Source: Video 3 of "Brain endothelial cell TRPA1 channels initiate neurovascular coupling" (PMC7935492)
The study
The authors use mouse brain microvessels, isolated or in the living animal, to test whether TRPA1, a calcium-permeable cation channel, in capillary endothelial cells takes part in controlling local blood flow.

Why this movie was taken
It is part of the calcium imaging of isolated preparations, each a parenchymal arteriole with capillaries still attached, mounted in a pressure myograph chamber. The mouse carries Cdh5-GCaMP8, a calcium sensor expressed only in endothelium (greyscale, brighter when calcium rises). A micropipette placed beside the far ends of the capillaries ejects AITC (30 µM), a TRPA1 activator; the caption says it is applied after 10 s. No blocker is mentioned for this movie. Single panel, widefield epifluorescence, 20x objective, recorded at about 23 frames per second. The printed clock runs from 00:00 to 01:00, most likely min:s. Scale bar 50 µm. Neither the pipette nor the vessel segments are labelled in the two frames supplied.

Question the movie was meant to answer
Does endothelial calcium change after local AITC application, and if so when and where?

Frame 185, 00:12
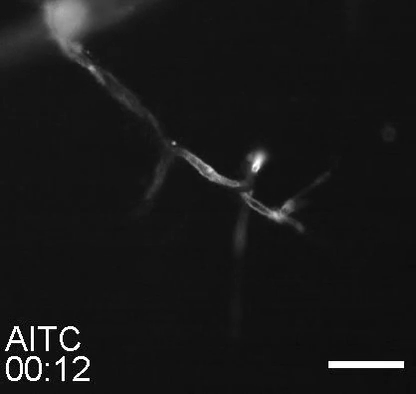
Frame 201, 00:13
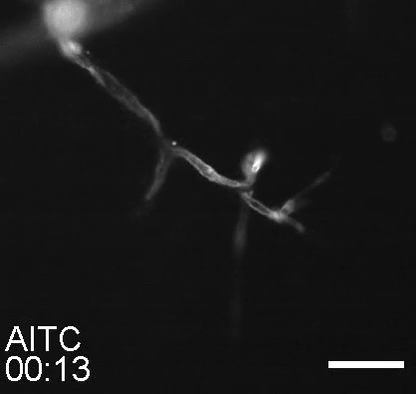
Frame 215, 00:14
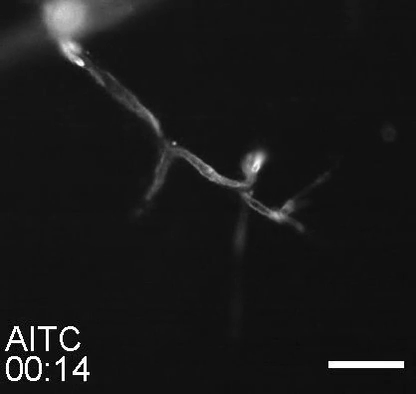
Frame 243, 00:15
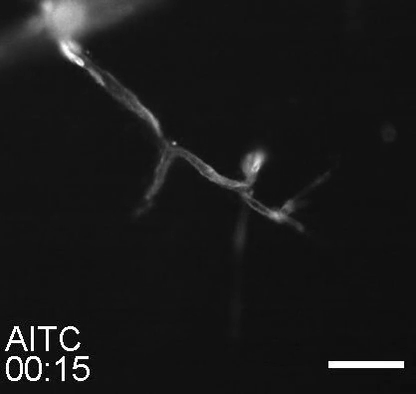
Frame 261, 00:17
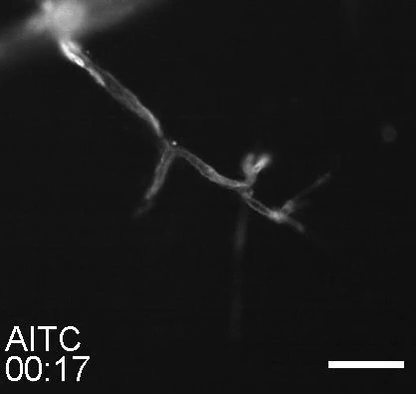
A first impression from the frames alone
A second, slower sequence runs down from the arteriole toward the capillary response. Seen: activation goes from the arteriolar patch (about 11.2 s) to the adjoining wall (about 13 s), the compact junction strip (13.5 to 14 s), the cell just downstream (14.5 s) and the wall midway to the branch point (peak about 17.5 s). The order is downstream. Estimate from the scale bar: about 55 µm in 6 s, near 10 µm/s, several times slower than the upstream advance. Inference: calcium or ATP relay may spread from the arteriolar end, so two fronts may converge. A weak patch midway along the segment had already risen at about 10 s, so the sequence is not perfectly ordered.

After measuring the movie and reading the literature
Calcium may fill a brain microvessel from both ends
In both recordings that show it (2 of 2), the arteriole end lights up before the stretch linking it to the stimulated capillaries, and part of that stretch then lights up from the arteriole downward; the cause is untested.

The tests that would establish the cause could not be run: there is no voltage record, no channel blocker with calcium imaged at the arteriole, and no dye control at this pipette distance. What follows is timing in two preparations.

The study argues that a TRPA1 activator puffed on capillary tips starts a slow calcium signal that climbs the capillaries and becomes electrical in the transitional segment. The first reader saw a second sequence running down from the arteriole.

It exists, but is shorter than described. The arteriolar patch rises at 11.2-11.4 s, the junction top at 12.05, the compact strip at 13.2, the next cell at 14.9 and the wall midway at 17.1 s: about 60 µm at 10 µm/s. Blur does not explain the junction steps. But the distal half of the segment fires as one block at 13.0 s, before the two middle compartments, one patch was active before the drug, and another first rises at 10.1-10.5 s. Order is suggestive in the steepest rise (p 0.03-0.04, uncorrected), mixed at half-rise and absent in 20% onsets.

More striking, the arteriolar end fires over 1.5 s before the wall linking it to the capillaries. Video 5, another preparation with ATP, shows both features: half-rise gets later down to 39 µm (9 µm/s), then the order reverses (33 µm/s upstream). Its turning point was chosen from the data, a small mid-segment rise slightly precedes the arteriolar one, and a capillary stretch fires very late, so cells can be skipped. The tally is 2 of 2 testable movies, with the TRPA1-blocked movie lacking the sequence apart from small rises. Videos 7 and 9 do not show the arteriole.

I favour two converging fronts (48%). Unrelated cell delays remain serious (30%). Direct drug exposure (15%) is open: the arteriole is about 190 µm from the pipette, and dye in Video 1 reached that distance by about 15 s, though not by 11.5 s. A fast electrical trigger is plausible from the paper's conduction speeds, but is inference.

Fig 5A and 5E come from these two movies. The bright arteriolar end is visible in 5A, but no ROI or trace covers it, and the models draw upstream arrows only. The nearest opened papers are the source and a review of the same relay; calcium waves along endothelium are established. What is left as possibly new is the early arteriolar focus and the partial downstream order. Searching was limited. The authors' other recordings could settle it.

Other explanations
(1) Independent cell latencies after a fast common trigger, resembling a wave by chance: 30%. For: pre-active cells, block firing, skipped cells, no order in 20% onsets. Against: a similar order and speed in Video 5.
(2) Drug reaching the arteriole directly, with delays set by local dose: 15%. Pipette tip to arteriolar patch is only about 190 µm (my estimate from Fig 5A). In Video 1, the dye edge above the vessel is about 50 µm upstream at 11.5 s, 104-130 at 12 s, 126-181 at 13 s and up to about 207 at 15 s, depending on threshold; exposure at 11.2 s looks unlikely, later exposure is not excluded, and the layout differs. Against: transitional cells nearer the pipette fire after the arteriole.
(3) Blood-side carriage or an unseen vessel path: about 5%, untested.
(4) Out-of-plane blur: about 2%; bleed is 10% of the peak at the junction top, 1% at the strip, up to 25% midway.
(5) Movement, bleaching, splicing: rejected.

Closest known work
Nearest opened: PMC7935492 (source): same movies, upstream capillary calcium relay and fast electrical conduction to the arteriole. Left as new: the arteriolar end firing before the connecting wall, and the partial downstream order (2 of 2 testable movies).
PMC8861442 (review, passages opened): same relay toward the arteriole; says hyperpolarisation helps maintain the drive for calcium entry; no downstream front in the passages read. Cites Uhrenholt 2007 on calcium waves along feed-artery endothelium (not opened).
PMC3531288 (not opened, listing): calcium waves in chains and T-shapes of cultured human endothelial cells, single and dual stimulation.
PMC12243451 (not opened, listing): regenerative IP3-evoked calcium spread in intact arteries.
Calcium waves along endothelium are established, so only the place and direction would be new.

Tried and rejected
Drift and unstable background: none. Blur: too small for the junction steps. Clean downstream sweep over the whole segment: rejected, the 80-115 µm wall fires at 13.0 s. Order in 20% onsets: looked for, not found. Videos 7 and 9 as repeats: no arteriole in view, no downstream leg. First dye thresholds spoiled by vessel movement; of three off-vessel bands only the upper one gave a usable edge. Order in spontaneous events, which the first reader proposed: not tested. Search for remote calcium by electrical coupling: no direct match.

